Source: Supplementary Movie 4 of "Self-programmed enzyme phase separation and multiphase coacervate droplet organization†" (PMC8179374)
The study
The authors work with cell-free mixtures of charged molecules that can separate from water as liquid droplets (coacervates), as models of membraneless organelles. One component is an enzyme, glucose oxidase (GOx, negatively charged), paired with a positively charged polysaccharide, DEAE-dextran. GOx turns glucose into gluconic acid, which lowers the pH when no buffer is present.

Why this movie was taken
GOx and DEAE-dextran were mixed with a second droplet-forming pair, ATP and poly-L-lysine, in water adjusted to about pH 10.2. Glucose was added to 100 mM, the higher of two doses filmed, and the sample was sealed in a passivated glass capillary chamber; preparation took about 2 min after glucose addition. Unlabelled transmitted-light microscopy, ×63 oil objective, single panel, no fluorescent markers. One image every 10 s; the printed clock (min:s) runs from 00:00 to 56:30. Scale bar 20 µm.

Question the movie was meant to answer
Does the appearance or internal organization of the droplets change over time after this dose of glucose, and if so, how and when?

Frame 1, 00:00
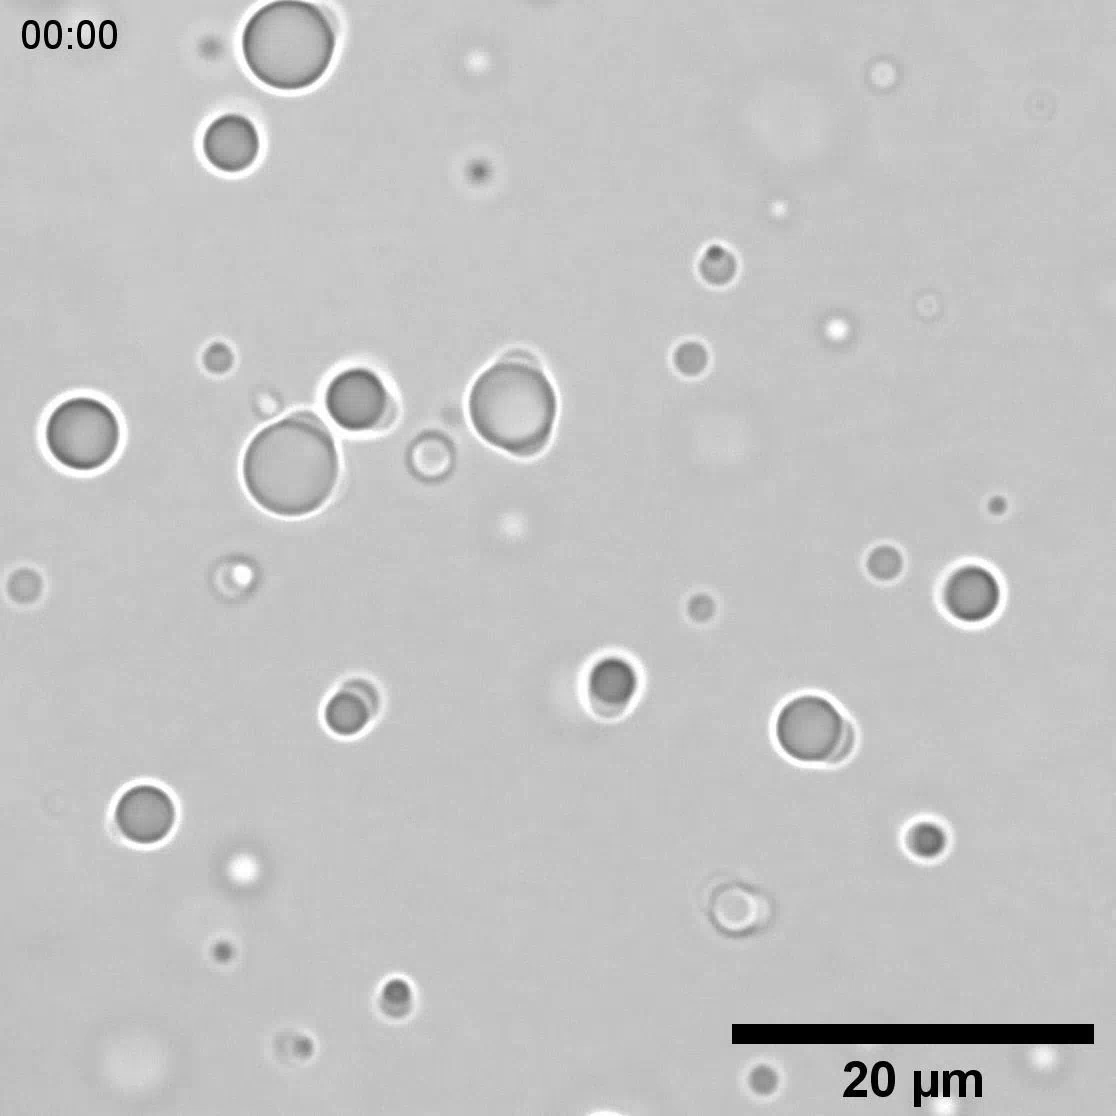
The system is a cell-free mixture of two oppositely charged pairs, GOx with DEAE-dextran and ATP with poly-L-lysine, each able to condense into a polymer-rich liquid. Charge holds these liquids together, so pH controls them. Near pH 10.2, GOx, whose isoelectric point is known to be about 4, is strongly negative, while poly-L-lysine and some of the DEAE groups have probably lost part of their positive charge. GOx makes gluconic acid from glucose, and without buffer the enzyme should acidify its own surroundings, first recharging the polycations and later, if pH falls far enough, weakening its own negative charge. The experiment asks whether this reorganizes the droplets.

At the first frame two condensed phases already coexist. Several droplets, up to about 5 µm across, pair a rounder, darker body with a paler cap; one large droplet carries caps at opposite poles. This partial engulfment implies immiscible liquids sharing an interface, with neither phase fully wetting the other. Other droplets look uniform, though a cap above or below the focal plane would be hidden. Contrast alone does not reveal which phase holds GOx. Because about 2 min passed after glucose addition, some acid has probably formed already, so this is not the untreated state.

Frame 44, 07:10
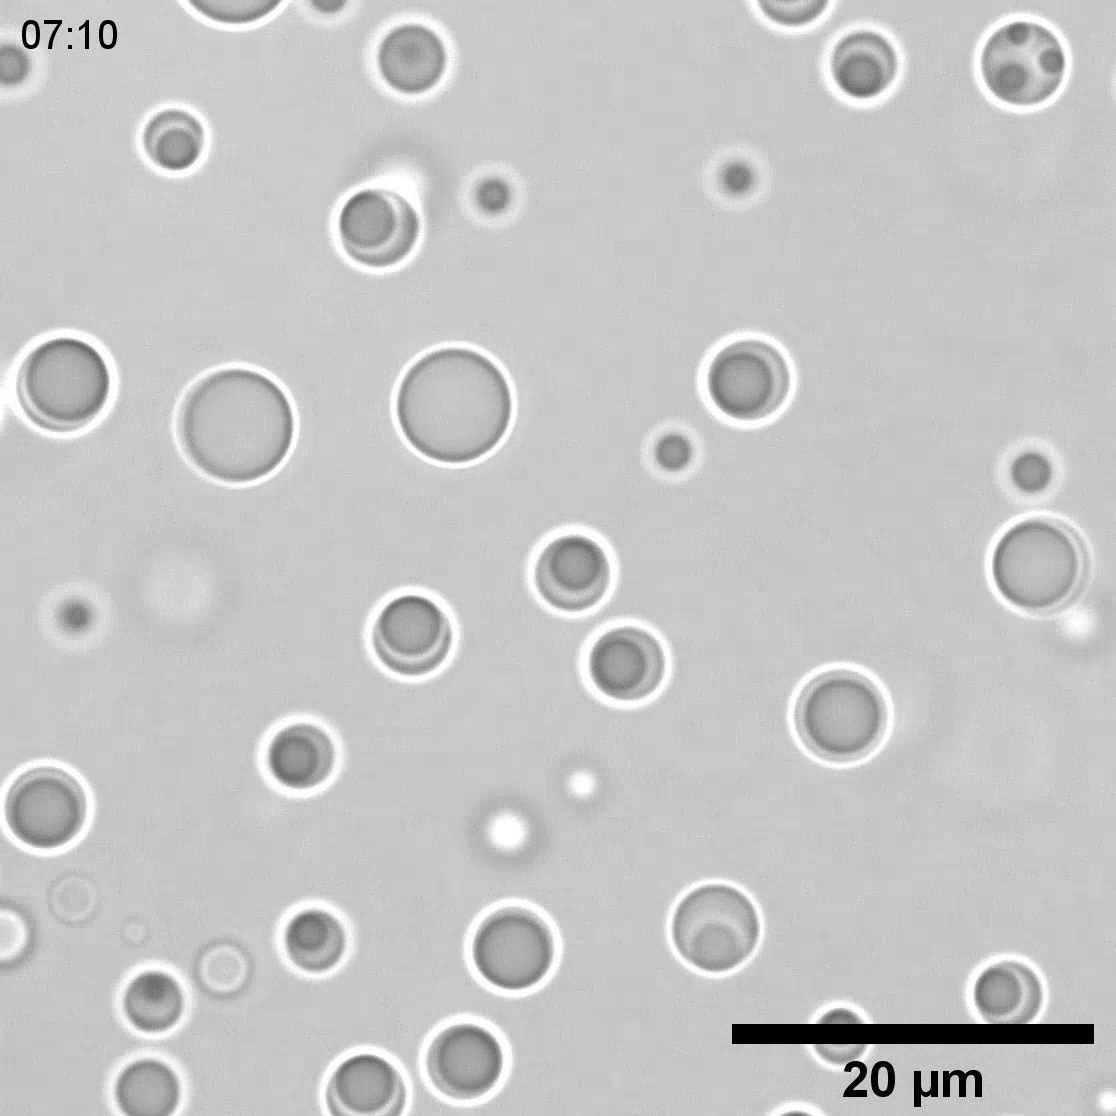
The two liquids have moved from partial contact toward nesting: the paler phase now surrounds, or nearly surrounds, the darker one. First the paler caps enlarged while droplets stayed lopsided, through about 02:40, and both of the largest droplets carried such caps too. Around 03:00 the caps flattened into the outline; by 03:40 most droplets were round, and distinct darker cores inside paler shells are now common. Complete enclosure is not certain everywhere, since many cores sit against one side.

Gluconic acid is probably recharging poly-L-lysine and the titratable DEAE groups, adding material and shifting the interfacial tensions so that the paler phase spreads over its partner. Growth of the caps fits this, and the darker liquid grows as well: the large left-hand droplet's dark body widens smoothly from about 5.3 to 6.1 µm, although a thin film of the paler liquid may add to its later outline. pH and composition are not measured here. The round, smooth shapes show that both phases remain liquid.

One droplet holds three dark cores, perhaps from merged shells whose cores have not yet fused, or from internal condensation. The largest droplets look nearly uniform, but since they were capped earlier, their paler liquid is probably spread thin or hidden along the viewing axis. More droplets share the focal plane, probably through settling, so their number alone does not demonstrate new condensation.

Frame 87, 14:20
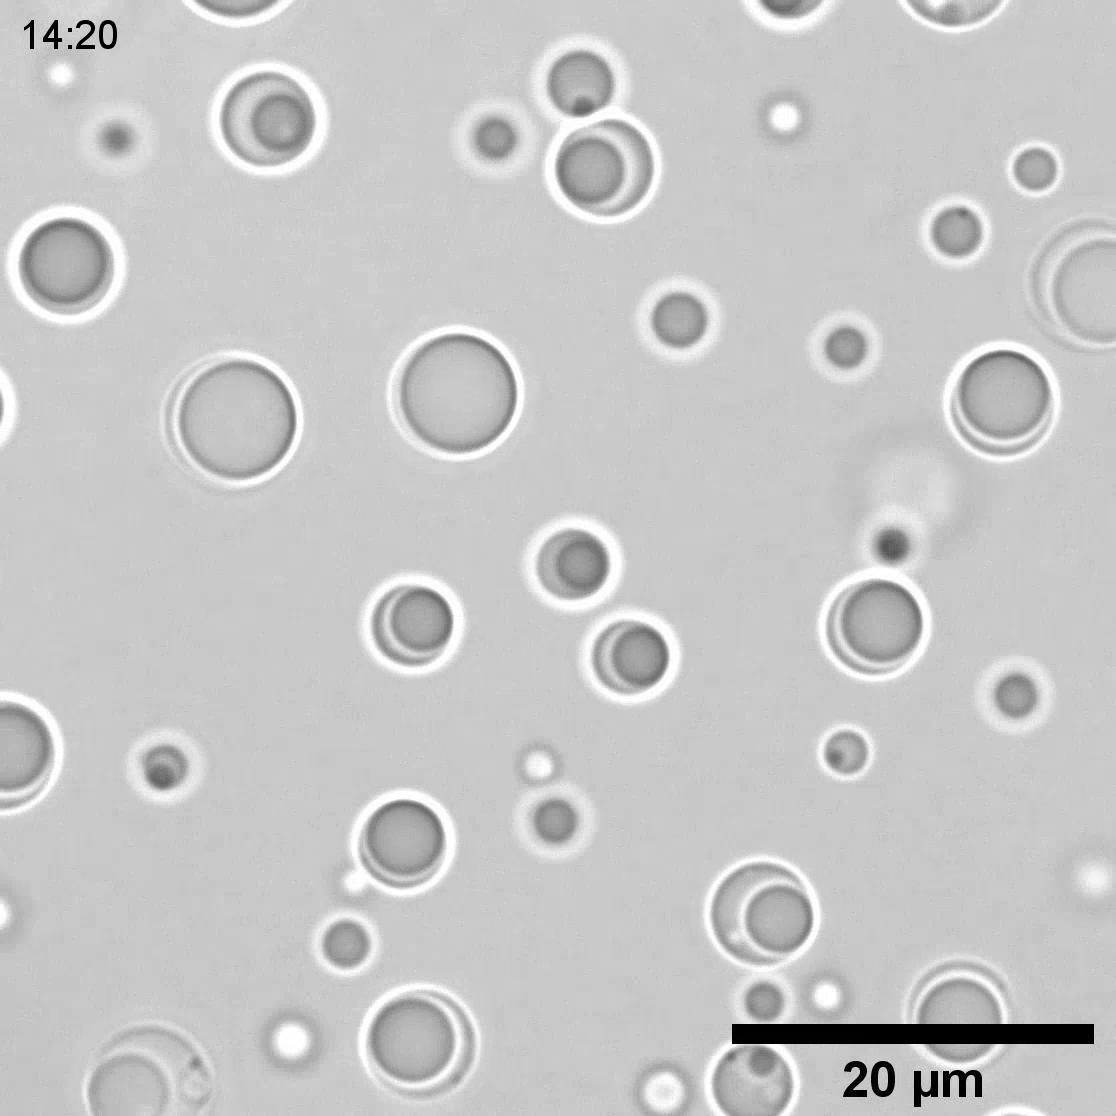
The nested arrangement holds, and shells can now be seen to fuse. At 07:50 two nested droplets near the lower right, about 5 and 3.3 µm across, are caught joined by a neck; by 08:00 they form one round droplet about 5.4 µm across, in which only one core is resolved. Rounding within 10 s shows a fluid shell, and the sizes fit simple pooling of both volumes. Other droplets touch and part without fusing, so contact does not guarantee merger.

The large left-hand droplet, capped at the start and nearly uniform at 07:10, shows a thin pale crescent again from about 07:40, clear by 09:40. Its equally large neighbour shows one at 11:10 and little afterwards. Since both already carried caps, these are probably spread films or turned caps coming back into profile, perhaps thickening, rather than first coats. The left droplet's dark body still widens slowly, from about 6.1 to 6.5 µm, so the darker liquid also keeps gaining material.

In the central droplets, the crescent changes sides over a minute or so while the core stays distinct. Either the core drifts within a fluid shell or the whole droplet turns. Persistent cores mean the two liquids remain immiscible, so any acidification so far has not dissolved either phase.

A few shells contain small inclusions, perhaps trapped dilute phase or secondary condensation. The fate of the three-core droplet cannot be followed reliably.

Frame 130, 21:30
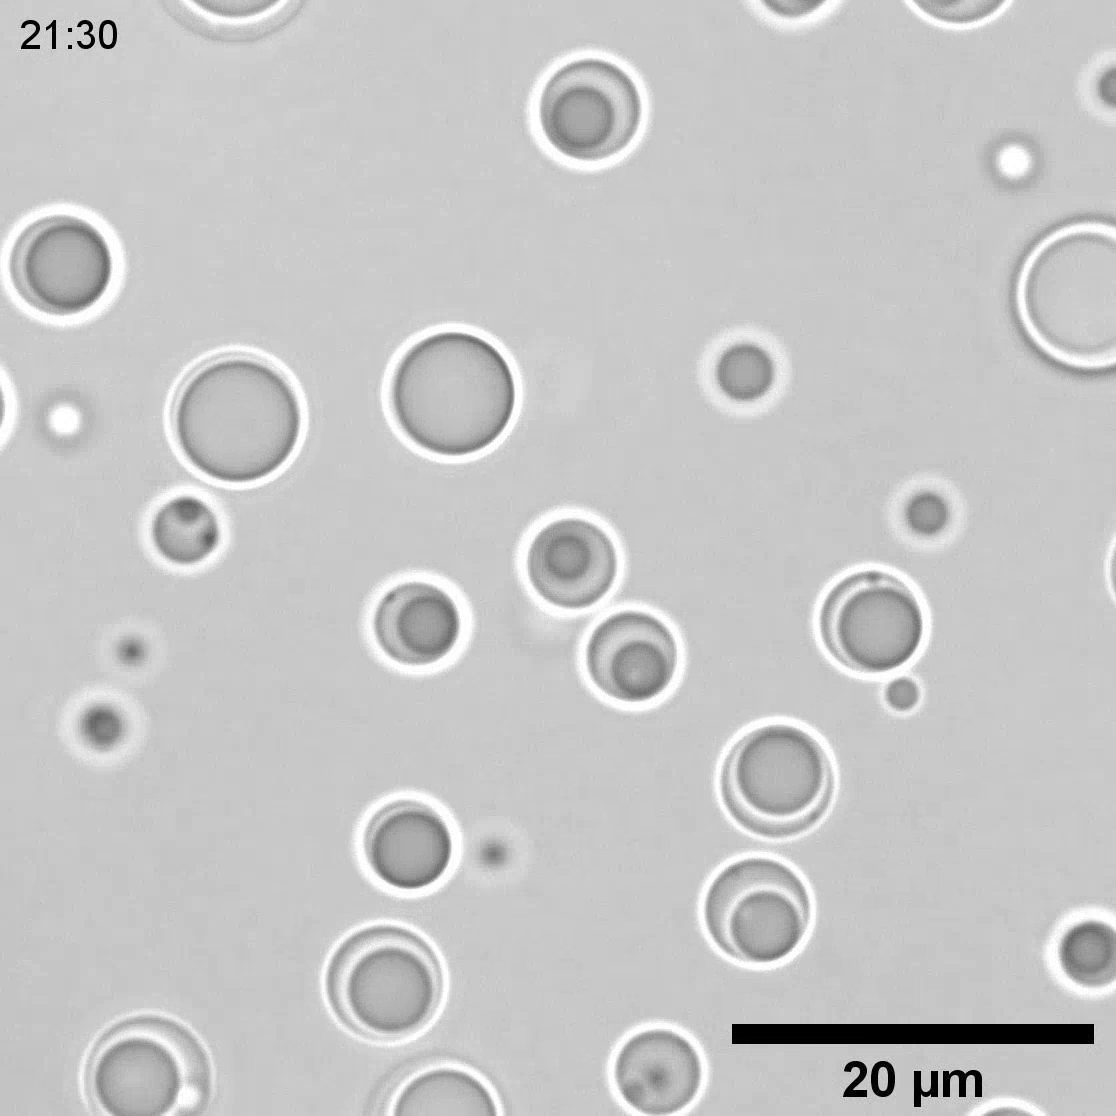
The nested droplets keep their architecture and grow mainly by fusing with other droplets. In the central pair, the upper droplet has a uniform, paler neighbour of nearly its own size (about 3.6 µm beside 3.9 µm) lying close from about 18:30. They are still separate at 20:00, merged but lobed at 20:10, and round by 20:20, about 4.9 µm across with a core of similar size. The neighbour's liquid therefore went into the shell, and the combined volume accounts for the new size. A minute and a half of proximity before merging in seconds fits slow drainage of a separating film. Its lower partner meets a small droplet at 19:50 to 20:00, which is gone by 20:10 and was probably absorbed.

Elsewhere growth has nearly stopped: a right-hand nested droplet holds 5.6 µm from 16:30, and the large left-hand core widens only from about 6.5 to 6.7 µm. The upper-left droplet, with only a faint rim at 14:20, shows a clearer crescent, most simply a turned cap. One large central droplet still looks uniform.

Two nested droplets stay in or near contact from about 18:00 without fusing, perhaps because residual surface charge or slow film drainage keeps them apart. A small pale droplet near the left side retains two dark cores for several minutes, so core fusion is also slow. Neither liquid is visibly dissolving.

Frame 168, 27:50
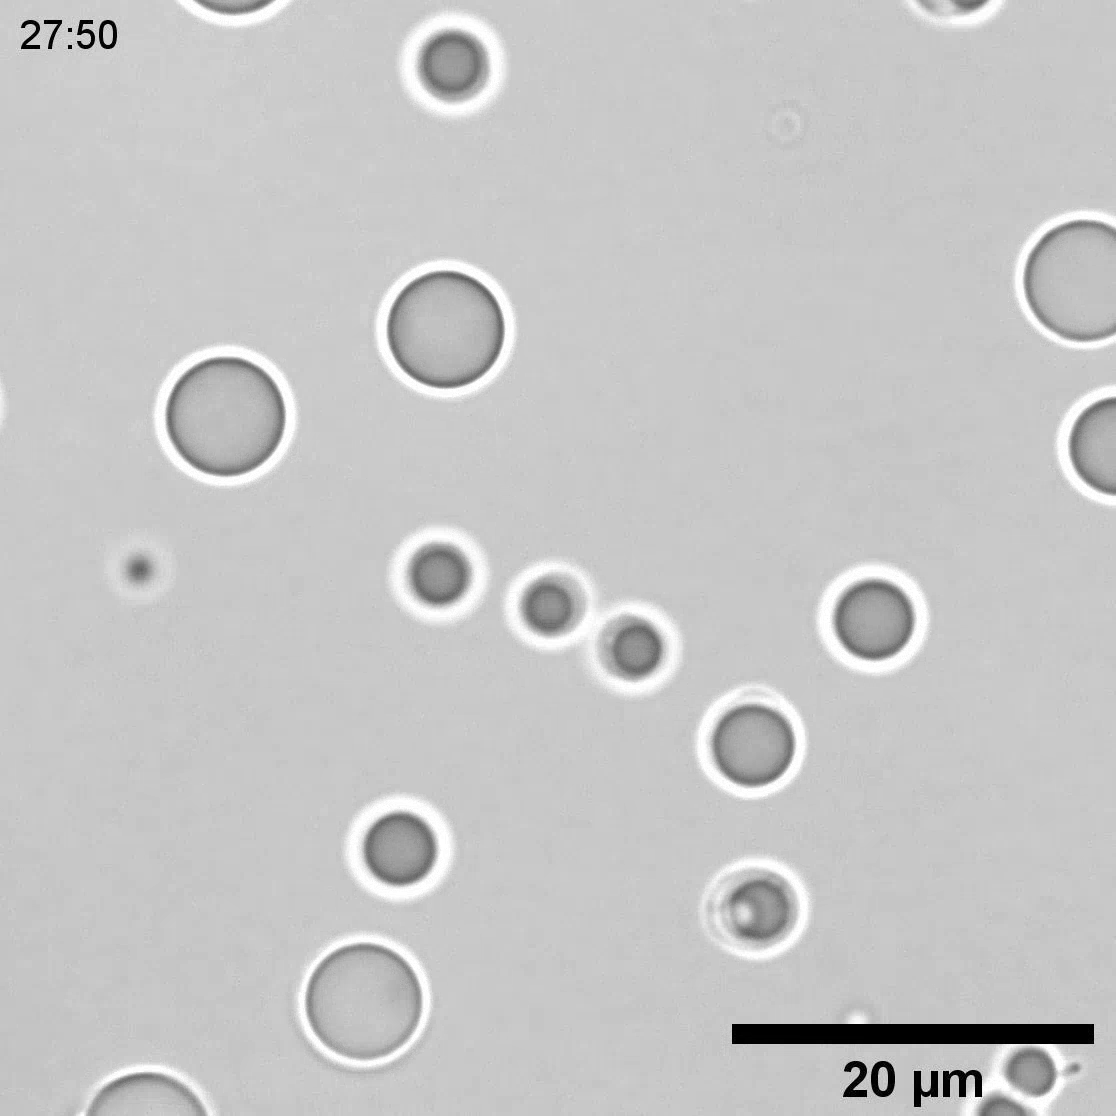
The paler shell liquid is now dissolving while the darker cores survive. Shells are still broad at 22:30 to 23:40, then thin from about 25:00. The right-hand nested droplet, steady at 5.6 µm, shrinks to its bare 4.4 µm core mostly between 25:30 and 26:40; the large left-hand droplet appears bare by 26:50, and by 27:50 the central pair and a few others keep only thin remnants. Cores stay round and close to their former size (the largest about 6.7 to 6.5 µm), so the loss is selective. Hidden caps or stripping of intact shells would not easily explain thinning in so many droplets within about two minutes of each other, although a thin residual film could hide in the bright halo.

The shell is therefore probably GOx/DEAE-dextran: as gluconic acid brings pH toward GOx's isoelectric point (about 4.2; PMC6470914), the enzyme loses negative charge and its attraction to the polycation. ATP keeps negative phosphates and poly-L-lysine stays charged, so their liquid should persist as the core. This is inferred, as neither pH nor composition is measured.

Near the lower right, a pale droplet with small dark cores touches a nested droplet at 27:10 to 27:30 and is gone by 27:40, when its partner bulges on that side and holds a bright pocket beside the core. They probably fused. The pocket may be the captured small core lying out of focus, or dilute phase trapped in the failing shell.

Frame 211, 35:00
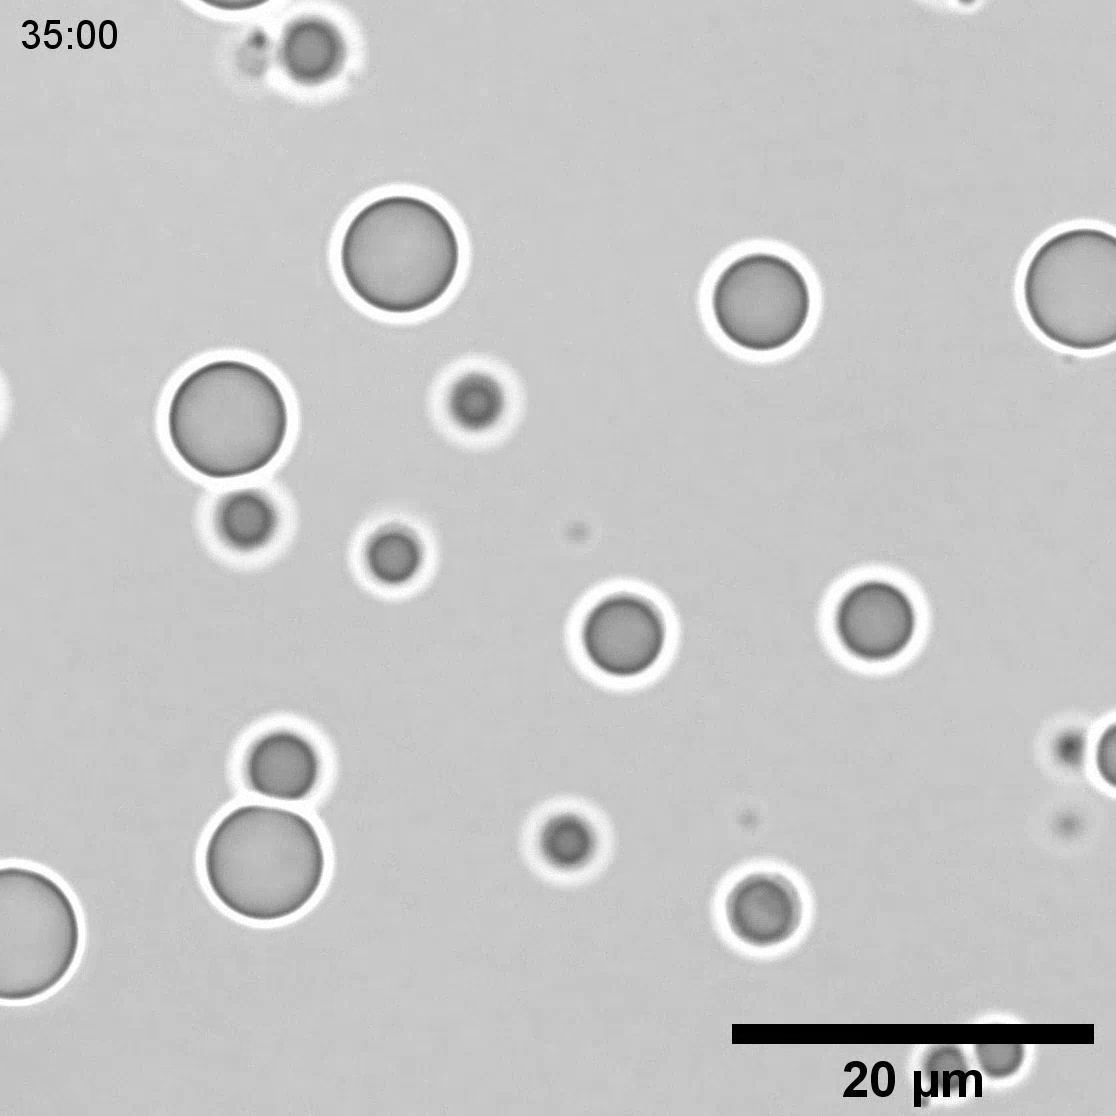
The system has nearly completed its switch from nested droplets to single-phase ones. The last shell remnants around the central pair mostly fade by about 30:10, and the crescent on the droplet below them is gone by 29:00. The surviving cores stay round and change little in size through 35:00, so dissolution remains selective. This fits an ATP/poly-L-lysine liquid that tolerates acidity, since ATP should keep several negative charges near pH 4. Released GOx may still work in solution, although oxygen in the sealed chamber could limit further acid production.

The bright pocket in the lower-right droplet outlasts its shell. It moves around and over the core through 31:40, then is absent at 31:50 and does not return. So abrupt a loss suggests either that a captured small core finally fused with the main one, or that a vacuole burst through the surface; slow dissolution would not end within 10 s. The same droplet keeps an uneven pale rim on one side from about 32:30, so it is the exception to complete shell loss.

Two bare droplets stay in apparent contact from 31:20 without merging, probably held apart by surface charge or a slowly draining film. Small specks beside some droplets could be residual GOx-rich material or aggregates, but their identity is unknown.

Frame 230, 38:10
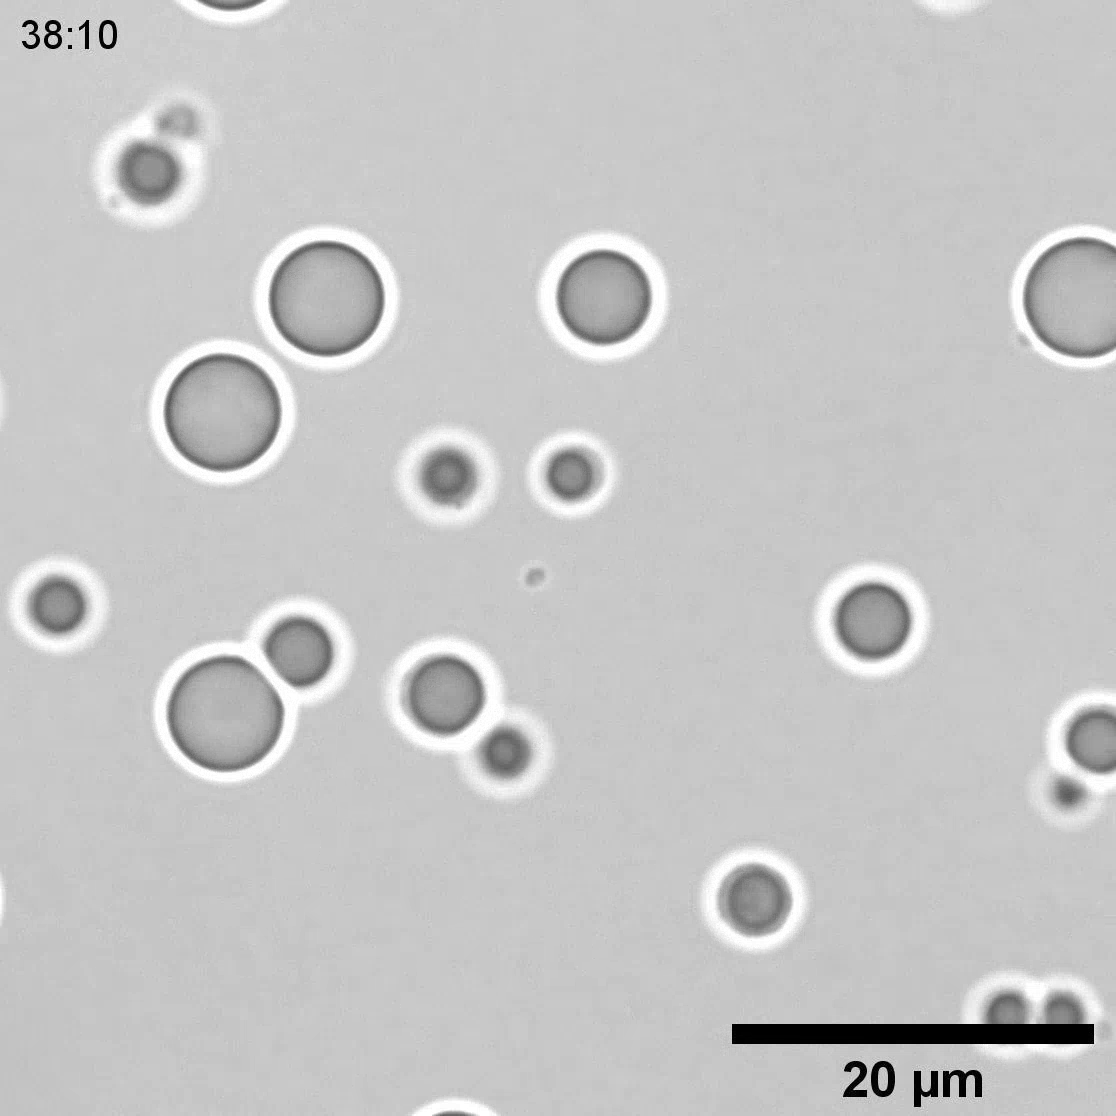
The system has settled into a single condensed phase, and no pale shell returns. The surviving droplets stay round and smooth, and the largest remain about 6.4 µm across. The presumed ATP/poly-L-lysine liquid is therefore neither visibly dissolving nor growing. Either acidification has slowed, perhaps because oxygen has run short, or the pH is still falling within a range this liquid tolerates.

The paired droplets at lower left stay together throughout, yet the smaller one shifts back and forth around its larger partner without fusing. A mobile contact favours a thin separating film or weak adhesion over a rigid bridge. Elsewhere, a small droplet leaves its large neighbour by 35:30, and another meets a mid-sized droplet by 38:10, so most contacts remain reversible.

The irregular cluster beside the upper-left droplet travels with it, swinging from one side to the other. It neither rounds up nor merges, which suggests an attached aggregate, possibly GOx precipitated near its isoelectric point, though its composition is unknown.

